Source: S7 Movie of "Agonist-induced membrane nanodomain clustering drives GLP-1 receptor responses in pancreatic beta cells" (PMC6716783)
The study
The authors ask how agonist binding affects the behaviour of the GLP-1 receptor, a G protein-coupled receptor and type 2 diabetes drug target, in the plasma membrane, and how this relates to signalling and internalization. They compare exendin-4 with two derived biased agonists, exendin-phe1 and exendin-asp3.

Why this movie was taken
It is one of four single-molecule recordings (vehicle, exendin-4, exendin-phe1, exendin-asp3); this one is exendin-phe1, 100 nM, cells stimulated for 10-15 min. CHO-K1 cells transiently express SNAP-tagged human GLP-1R at low level, labelled with SNAP-Surface 549 (shown in grey; bright spots are labelled receptors). Live TIRF microscopy at 37 °C, so only fluorescence near the coverslip is seen. Single panel. Blue overlays are particle positions and trajectories from automated tracking software, not a second dye. Images were acquired every 30 ms; the file appears to contain repeated frames, and playback speed is not stated. No clock or scale bar is visible.

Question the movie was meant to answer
How do individual receptors move in the plasma membrane of cells treated with exendin-phe1?

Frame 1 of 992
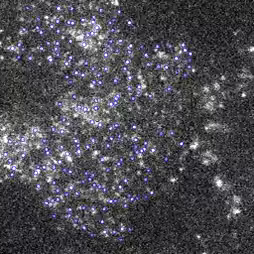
The basal membrane of a CHO-K1 cell, pressed against the coverslip, still carries well over a hundred resolvable GLP-1 receptor spots after 10-15 min in exendin-phe1, so internalization has not emptied this surface. Without an earlier frame or the vehicle movie, I can't say how many receptors have left.

GLP-1R is a class B GPCR. In other work, agonist binding lets it activate Gs and raise cAMP; it can also recruit β-arrestin, gather into membrane nanodomains and enter endosomes. Exendin-phe1 is known as a biased agonist with weak arrestin recruitment and slow internalization. Receptors in a fluid bilayer normally diffuse laterally, and actin corrals, lipid domains, partner proteins or coated pits can slow or trap them. Filming every 30 ms probes that mobility.

The receptors are scattered over the cell footprint, mostly as separate spots that the software has marked, as expected from low expression. Brighter, blurred patches within the footprint and beyond its edge are mostly unmarked. They could be crowded receptors, membrane folds, labelled endosomes just beneath the membrane, or parts of neighbouring cells. Spot brightness varies, but it cannot separate single receptors from small oligomers here. Nor can one frame distinguish free from confined receptors; the coming displacements must do that.

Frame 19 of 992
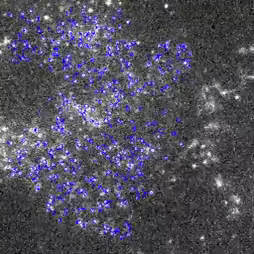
Receptors in this membrane are a mixed population: many shift laterally within about half a second at most (less if frames are repeated), while others hardly move. In the lower half of the cell the spot pattern rearranges from one sampled frame to the next. Yet a few receptors, including two near the cell's edge, sit at essentially the same place throughout, so whole-cell drift cannot explain the motion. The mobile ones are probably diffusing in the bilayer; the still ones may be held by actin corrals, lipid nanodomains or coated pits, though such short tracks cannot tell confinement from slow diffusion.

The denser marking reflects accumulating trajectories, not receptor delivery, and the footprint stays the same, so no net loss by endocytosis is evident. Outside it, one blurred patch now resolves into separate spots, favouring crowded receptors, probably on a neighbouring cell or thin process, over a single endosome there.

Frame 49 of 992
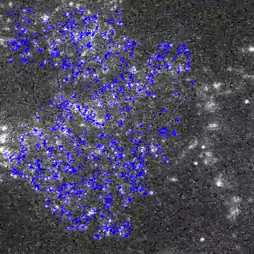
The receptors keep exploring the membrane locally rather than travelling across the cell. Over at most about 0.9 s, most tracks fold into short, compact tangles with no shared direction, as expected for Brownian steps and not for membrane flow or motor-driven transport. Toward the cell's right margin, a small patch fills with a dense knot of track, so one or a few receptors there have probably revisited the same area, through confinement or simply slow diffusion. A bright receptor on the lower right edge still has not moved, which strengthens the case for a nearly immobile fraction.

Track density rises most in the lower cell, but the overlay includes past positions, so this does not show recruitment or clustering. The footprint is unchanged and receptor spots remain throughout, so no wholesale loss by endocytosis is visible, although this window is too short to judge internalization. Whether exendin-phe1 alters this mobility requires diffusion coefficients compared with vehicle.

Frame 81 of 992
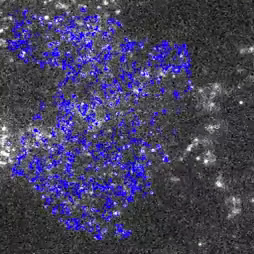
Individual receptors now drop out of view while others keep exploring the same membrane. The dense knot of track near the right margin had disappeared well before the end of this interval of at most about 1 s, so that receptor (or group) probably bleached, blinked or was lost by the tracker. Internalization is possible, but one disappearance cannot show it. This also refines my earlier reading: the overlay does not keep every past position, and seems to drop tracks that end.

The surviving receptors still wander without a common direction. In the upper right lobe their tracks have filled in yet stop at its outer border, as expected for diffusion bounded by the edge of the adherent membrane, though a tracking mask could look the same. The receptor on the lower right edge remains in place, now for up to about 2.4 s, which fits stable trapping better than slow free diffusion. The footprint remains populated, with no sign of collective clearance.

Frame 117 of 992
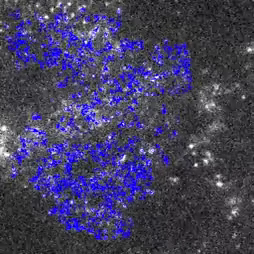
The receptors are redistributing within patches of membrane, without a cell-wide current. Over at most about 1.1 s, tracks thin out in the middle of the cell while dense, folded tracks persist in the lower cell and upper lobes. This probably combines continued diffusion with tracks ending through bleaching, blinking or lost links, so the thinner band is not evidence of receptor clearance; untracked fluorescence remains there.

The hazy patch near the cell's centre keeps its position as the tracks around it change, suggesting a lasting membrane feature or crowded receptors, though out-of-focus endosomes are possible. The lower right edge still carries a compact track, now for up to about 3.5 s, consistent with continued trapping. In the upper right lobe, tracks have extended down along a nearly straight limit, which makes an analysis mask more likely than I allowed and weakens it as evidence for a membrane boundary. Endocytosis remains unresolved.

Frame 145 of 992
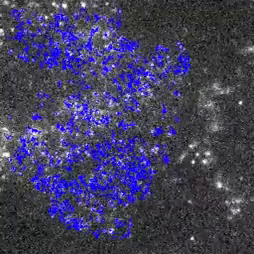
The receptors keep mixing locally, but the membrane they explore is not uniform. Over at most about 0.8 s, tracks around a small dark area in the lower cell are replaced and refolded, while the area itself stays nearly free of both tracks and receptor spots. Random bleaching would not spare the same place, so receptors are probably excluded there by the cortex or an adhesion, or the membrane arches out of the thin TIRF field.

The bright receptor on the lower right edge, fixed since the first frame, disappears near the end, after up to about 4.2 s. It drops from full brightness to background in a single step, as a single fluorophore does when it bleaches or blinks, so this loss is not evidence of release or endocytosis. Several isolated receptors near the right margin, and one on the left, still keep compact tracks at their original positions, so stable trapping was not unique to it.

In the upper right lobe, tracks along the lower outer border vanished partway through, probably as a few wide-ranging trajectories ended. Whether they ended by bleaching, tracking loss or endocytosis is unclear, and the footprint remains populated.

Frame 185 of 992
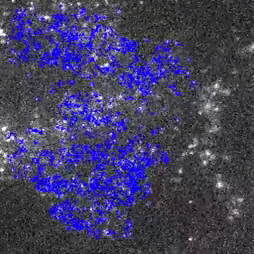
The compact, nearly immobile receptors near the margins are disappearing one by one, while neighbours keep exploring the membrane. Over at most about 1.2 s, one of the paired knots of track near the right margin goes early and the other later, and a small track above them and the isolated one on the left are lost only near the end. This staggered loss suggests independent events, probably bleaching, blinking or tracking failure. Endocytosis from coated pits remains possible, but track loss alone cannot identify it. The observed residence times are therefore only minimum trapping times.

Two bright, tracked spots side by side at the right of the lower cell have stayed in place since the first frame, now for up to about 5.5 s, so they are the strongest cases for stable trapping. In the lower cell, tracks remain dense around the small dark area, which stays sparsely visited, supporting a lasting exclusion zone or membrane raised out of the TIRF field. The footprint otherwise remains populated, with no collective clearance.

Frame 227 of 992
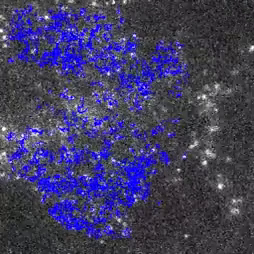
The receptors at the right of the lower cell lose a large part of their track network in one step, about 0.9 s into this interval of at most about 1.3 s. Its upper right part goes from more than half covered to almost bare within about 0.1 s, so one or a few wide-ranging trajectories had probably built it. Over the hazy centre the loss is stepwise too: about a third of the track cover goes within the first 0.1 s, some refills, and more goes in the last 0.3 s. The haze beneath persists, so it does not depend on the tracked receptors. Crowded receptors that the software cannot link, or fluorescence just beneath the membrane, probably produce it, and bleaching or lost links explain the track losses at least as well as endocytosis.

Beyond the right margin, receptor spots line up along a thin diagonal path toward the neighbouring patches, most clearly late in the interval. They probably lie on a narrow membrane process, such as a filopodium or retraction fibre, that confines their movement. One of them is now tracked, so any analysis mask extends beyond the main footprint here. A new compact track also begins late, just beyond the lower right edge. The two fixed spots at the right of the lower cell stay in place, now for up to about 6.8 s.

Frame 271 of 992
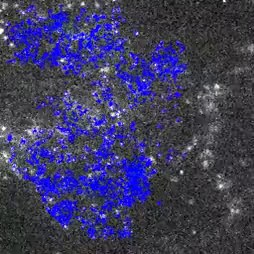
A bright patch, broader than most single receptor spots, comes into view below the upper lobe as the tracks lying over it end together, about 0.8 s into this interval of at most about 1.3 s. Those tracks had covered the place, so when the fluorescence gathered there is unknown, and its sudden appearance is not evidence of vesicle fusion. It then stays nearly in place, as trapped receptors or a labelled endosome close to the membrane would. A second, smaller group brightens late beside the central haze. It could be receptors that have come together or a labelled vesicle nearing the membrane, and its appearance alone doesn't show endocytosis.

One of the two fixed spots at the right of the lower cell vanishes in a single step at about 0.2 s, after up to about 7 s in one place. That suggests bleaching or blinking of one fluorophore and makes 7 s a minimum trapping time. Its neighbour stays, now for up to about 8.1 s. Near the right margin, one compact elongated track disappears midway, while the new compact track beyond the lower right edge holds its place. Spots still line the thin process beyond the right margin, which supports a persistent membrane connection there.

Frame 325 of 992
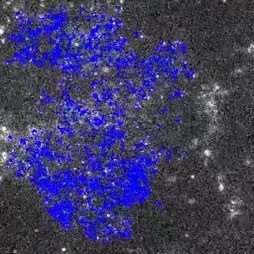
The receptors beside the central haze disperse or dim quickly, whereas the bright patch below the upper lobe stays put, slowly dimming, throughout this interval of at most about 1.6 s. The first group is already weak early in the interval, which fits a brief encounter of diffusing receptors better than a lasting endosome. The persistent patch could be trapped receptors or a labelled compartment near the membrane; its stability alone can't separate them.

In the upper right lobe, the dense track on its lower inner side vanishes early while spots remain nearby, so probably one or a few long trajectories ended without the local receptor pool being lost. Later, a receptor is tracked just beyond the lobe's former outer border, so that border was not a fixed limit to diffusion.

A compact track near the right margin thickens in place, consistent with local confinement or slow diffusion. The compact track beyond the lower right edge also stays, now for up to about 3.1 s, and the fixed spot at the right of the lower cell for up to about 9.7 s. The footprint shows no collective clearance.

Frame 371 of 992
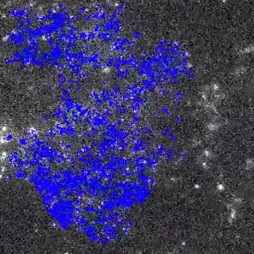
The compact track beyond the lower right edge ends near the close of this interval of at most about 1.4 s, after staying in place for up to about 4.3 s. That is only a minimum residence, because bleaching or blinking could end the track as readily as endocytosis. The fixed spot at the right of the lower cell outlasts it and has now kept its position for up to about 11 s, so it is the longest-held one so far.

A bright patch, broader than most single spots, also appears abruptly in the left part of the lower cell about midway, stays nearly fixed for about 0.4 s if no frames are repeated, then narrows and is gone by the end. It may be a labelled vesicle briefly approaching the membrane or a short-lived receptor encounter; without a visible spreading ring, vesicle fusion has no clear support. The older patch below the upper lobe persists, so the two differ in stability.

On the lower cell's right side, part of the dense network vanishes early, but spots remain nearby, again suggesting long trajectories ended without local clearance.

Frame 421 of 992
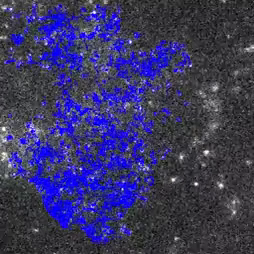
The fluorescence gathered below the upper lobe breaks up after up to about 4 s in view. The broad patch is still present early in this interval of at most about 1.5 s, then shrinks, and by the end only small spots and short tracks occupy its place. Receptors leaving a transient cluster would explain this, but so would bleaching or a labelled vesicle moving out of the TIRF field. No spreading ring supports fusion.

In the left part of the upper lobe the wide tracks vanish in one step at the very end, while one compact knot stays in place. One or a few wide-ranging trajectories ended there as a confined or slow receptor, or several, persisted, so both mobility classes share the same membrane. The compact elongated track near the right margin also holds its place.

Beyond that margin, a bright untracked spot wanders back and forth over about three of its own widths, as expected for diffusion. A second one brightens on a hazy patch nearby only about 1.1 s in and hardly moves. Mobile and stationary labelled receptors or compartments therefore also lie outside the tracked footprint. The footprint stays populated, and internalization remains unresolved.

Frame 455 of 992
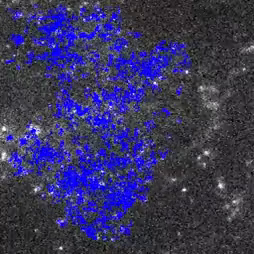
Receptors that had ranged widely along the lower left edge drop out of the tracking almost at once, in the first 0.2 s or so of this interval of at most about 1 s. The solid band of track there vanishes in one step, so it was probably built by one or a few long trajectories. Receptor spots and short new tracks still occupy that edge, so bleaching, blinking or a lost link explains the loss better than local endocytosis. Another stretch higher on the same edge goes only near the end, a separate event.

Beyond the right margin, the wandering bright spot comes close to its stationary neighbour over about the first 0.6 s, then drifts away again, while the neighbour flickers and dims. The reversal fits continued diffusion of a receptor, a small cluster or a vesicle better than directed motor transport or capture by the neighbour. The compact knot in the upper left lobe persists, so confined or slow receptors still coexist with mobile ones.

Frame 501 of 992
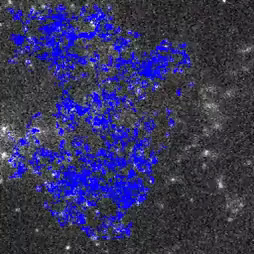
Receptor tracks in the lower cell turn over abruptly, leaving one patch of membrane sparsely marked. About 0.9 s into this interval of at most about 1.4 s, the tracks covering that patch vanish within about 0.1 s, and it then stays dark with few spots. It had been about three-quarters covered until then, and it lies lower in the cell than the dark area described earlier. One or a few wide-ranging receptors had therefore probably crossed it before bleaching, blinking or losing their link, and the bare patch reflects ended tracks rather than exclusion of receptors.

Along the lower left edge, new tracks extend from a bright spot's former position up the cell margin by mid-interval, probably from receptors diffusing along it. The dense band farther up on the left breaks apart only late, separately.

Beyond the right margin, one of the two bright spots, the wandering one, leaves its place almost at once while the other stays put. The compact upper left knot also persists, and the footprint remains populated, with no collective clearance.

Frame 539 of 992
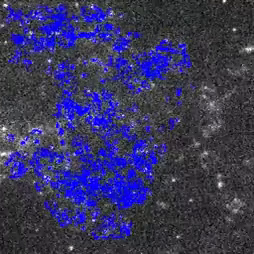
The receptors in the narrower stretch between the upper lobes and the cell centre lose much of their track network abruptly, about 0.4-0.6 s into this interval of at most about 1.1 s. The sharp step suggests that one or a few wide-ranging trajectories ended together or nearly so, through bleaching, blinking or lost links. A bright spot at that stretch's left edge, visible early, stays almost still to the end, so fluorescence was not cleared there; it could be a trapped receptor, a small cluster or a labelled vesicle at the membrane.

Right of the central haze, tracks thin more gradually and mostly late, as expected for separate endings. The upper left knot and the compact elongated track near the right margin keep their places, extending their minimum confinement times. The patch that had just lost its tracks in the lower cell refills from about a quarter to about half covered, so receptors can reach it. There is still no collective loss pointing to internalization.

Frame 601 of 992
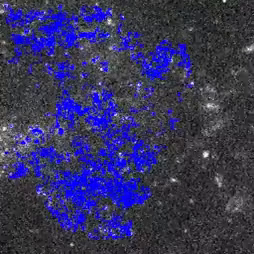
The receptors make a brief gathering at the left side of the lower cell. A bright cluster appears there within the first 0.2 s of this interval of at most about 1.9 s, begins to weaken by about 0.5-0.6 s and is gone by about 0.7 s, as another short-lived bright spot appears close by. That speed fits a transient encounter of diffusing receptors, although a labelled vesicle dipping into the TIRF field could look similar; no spreading ring supports fusion.

Between the upper lobe and the upper right lobe, a stretch of track vanishes late in one step, so a few wide-ranging trajectories probably ended. Meanwhile tracks lengthen down the right lobe's outer border, with a spot at their tip at the end, consistent with a receptor diffusing along that edge.

Near the right margin, one compact track is lost early while a lower one persists, as does the upper left knot. Beyond that margin, a compact spot brightens and then holds its place, possibly a cluster or vesicle. The footprint remains populated.

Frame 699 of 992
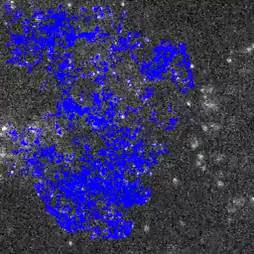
The receptors along the cell's edges are exploring more membrane over this interval of at most about 2.9 s, while other tracks end separately. The trajectory down the upper right lobe's outer border keeps extending, then turns inward along the lobe's lower side. Tracks also thicken into an almost continuous band along the lower left edge and fill much of the lower tip. This fits receptors diffusing along the limit of the accessible membrane, although an analysis mask could look similar.

Track loss remains local: part of the top of the upper lobe and a compact patch at the cell's lower far left both disappear at about 2.4 s, at opposite ends of the cell, probably by coincidence through bleaching, blinking or lost links.

Below the upper right lobe, several bright receptors gather briefly at about 1 s, then rearrange as new tracks build there. Beyond the right margin, the compact spot holds until about 2 s, then gives way to several weaker spots, which favours a dispersing cluster over a single vesicle. The upper left knot persists, and no collective internalization is visible.

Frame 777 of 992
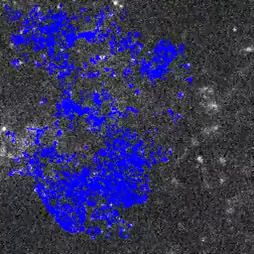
The receptors that had been tracing the cell's edges drop out in separate steps over this interval of at most about 2.3 s. The band along the upper right lobe's outer border lasts until about 1.2 s, then vanishes by about 1.6 s while the lobe's core network stays. That border was therefore probably drawn by one or a few wide-ranging receptors, not by many enriched at the edge. The lower tip loses its tracks only in the last 0.4 s, yet the lower left band persists. Such staggered, local endings fit bleaching, blinking or lost links better than coordinated endocytosis.

Below the upper right lobe, the tracks that followed the brief gathering are gone within 0.4 s, and two small compact tracks appear later and hold their places, probably newly trapped or slow receptors. The compact track near the right margin ends between about 1.6 and 2 s.

Beyond that margin, the weaker spots give way early to one bright spot that then stays put, so receptors may have regrouped there, though a vesicle is again possible.

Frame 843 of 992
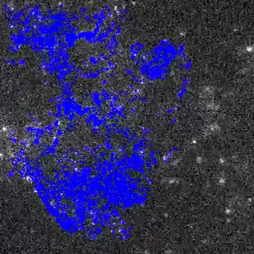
The receptors near the right margin show how easily two compact tracks can look like one release. At about 0.3-0.4 s into this interval of at most about 2 s, a bright spot lies at the upper tip of the lower compact track while the upper track spreads toward it. At about 0.7 s the upper track vanishes in the same step as the lower one gains its length, leaving a narrow streak along the margin. The software probably joined two neighbouring tracks as a receptor passed between them; release of one slow receptor to diffuse along the edge remains possible, but the evidence for it is weak.

Elsewhere, trajectories end in separate steps. A dense patch on the left of the lower cell is lost at about 0.7-1 s, whereas the network at the lower cell's upper right thins abruptly only in the last 0.3 s. The band along the lower left edge persists, so bleaching, blinking or lost links again explain this better than coordinated endocytosis.

Beyond the right margin, the bright spot that had stayed put dims late without moving away. Receptors reappear intermittently along the thin process, supporting its continued presence. Internalization remains unresolved.

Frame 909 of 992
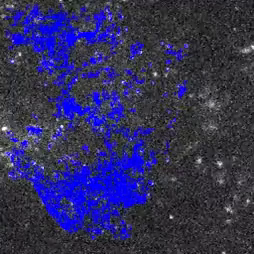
The receptors that had built the upper right lobe's dense core leave the tracking record in two steps over this interval of at most about 2 s. Most of the network vanishes between about 0.3 and 0.7 s, and its lower remnant goes between about 1 and 1.3 s, so even this core was probably drawn by a few wide-ranging receptors. As the remnant ends, a bright untracked spot appears beside it and stays nearly in place to the end. It could be a newly trapped receptor, a small cluster or a labelled vesicle. Short tracks also persist nearby, so the lobe is not cleared, and endocytosis remains unproven.

The narrow streak near the right margin shortens but keeps its position, so any receptor released there did not travel far. On the thin process beyond, a bright spot gives way by about 0.7 s to a faint diagonal streak, visible again at the end, consistent with receptors moving along a narrow membrane. The lower left edge band persists.

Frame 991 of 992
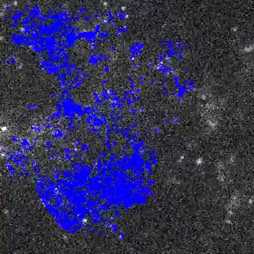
The receptors end the recording as they began it, mixed in mobility. Over this interval of at most about 2.5 s, the streak near the right margin gains a side arm from about 0.1-0.4 s, and by about 1.1 s a separate receptor spot is tracked on its other side. The resulting branched outline is probably several neighbouring receptors' tracks overlapping, and not one receptor freed from confinement. The fixed spot at the right of the lower cell is still in its original place, dimmer, after up to about 30 s.

Elsewhere, tracks are lost separately: from a patch at the far left and right of the central haze within about 0.4 s, and at the lower tip between about 1.5 and 1.9 s. By the upper right lobe, a bright untracked spot wanders within a small area, fading and brightening, until about 1.5 s; tracked receptors then occupy the same corner, so fluorescence there was mobile and not stably trapped.

At the base of the thin process, a spot lingers from about 1 to 1.9 s, and a spot lies farther out at the end, possibly the same receptor diffusing along it.

Across the movie, receptors range from wandering to long local residence without collective clearance. Whether exendin-phe1 causes this needs comparison with vehicle.

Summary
The GLP-1 receptor is a class B GPCR that, in other work, signals through Gs when an agonist binds, and can also recruit arrestin, cluster and be internalized. Here, receptors on the basal membrane of a CHO-K1 cell, 10-15 min into exendin-phe1, move individually for at most about 30 s (about 15 s if every frame is shown twice).

From the first second, many receptors wander without a common direction, probably by diffusion, while others barely move. One spot at the right of the lower cell keeps its place throughout. Two other fixed receptors vanish in single steps at about 4.2 and 7 s, as single fluorophores do when they bleach or blink. Brief gatherings come and go; a longer-lived patch below the upper lobe is in view from about 7.6 to 12 s, its onset hidden by tracks.

Tracks end at staggered times and places. The untracked fluorescence over the footprint fades by a little over half, and the study's vehicle cell fades about as much. Bleaching therefore probably explains most of the loss, not internalization.

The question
The movie answers it largely. Receptors on this exendin-phe1-treated cell are a mixed population: most wander over seconds and a few stay fixed. Frames 1-49 show both classes, frames 141-143 and 233-235 the single-step losses, and frames 1-991 the longest-held spot. Frames 371, 601 and 991 show wide areas covered by track.

The study's other recordings give it meaning. In the vehicle cell, tracks also spread into a wide network; in the exendin-4 and exendin-asp3 cells they mostly stay compact and separate. Over up to about 1.2 s the early spot pattern keeps about a third of its short-lag correlation here and a quarter in vehicle, but about 87% and 79% with exendin-4 and exendin-asp3. Receptors on exendin-phe1 therefore behave much more like unstimulated ones. In other work, exendin-asp3 caused membrane clustering and endocytosis whereas exendin-phe1 did not cluster receptors and caused little endocytosis (PMC7429481). Each condition here is one cell, with different brightness and crowding, so the comparison is suggestive. The movie gives no diffusion coefficients or mobile fraction, since tracks overlap and scale is unknown.

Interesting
1. Short-lived gatherings (frames 267-279, 349-363 and 543-559) last about half a second or less and could be receptor encounters in nanodomains or coated pits, or vesicles near the membrane. I am fairly sure they are transient, but unsure of their nature. Two-colour TIRF with clathrin or a lipid-domain reporter, plus pH-sensitive receptor tags, would separate these.

2. One spot stays fixed for the whole recording (frames 1-991) and dims gradually, not in one step. It could be several receptors held together in a stable structure, such as a clathrin plaque or adhesion, rather than a single molecule. Confidence is high that it stays, low on what it is. Counting bleaching steps and imaging clathrin and paxillin would test it.

3. Receptor access is uneven over time. A small lower-cell area stays almost free of tracks from frame 81 to 271 while the surrounding membrane is more than half covered, is about half covered by frame 371, and is fully covered at the end. It was not a fixed barrier. It could be shifting adhesion, membrane height or chance. Confidence is moderate that occupancy changed, low on cause. A membrane dye with paxillin or actin markers, compared with simulated diffusion, would tell.

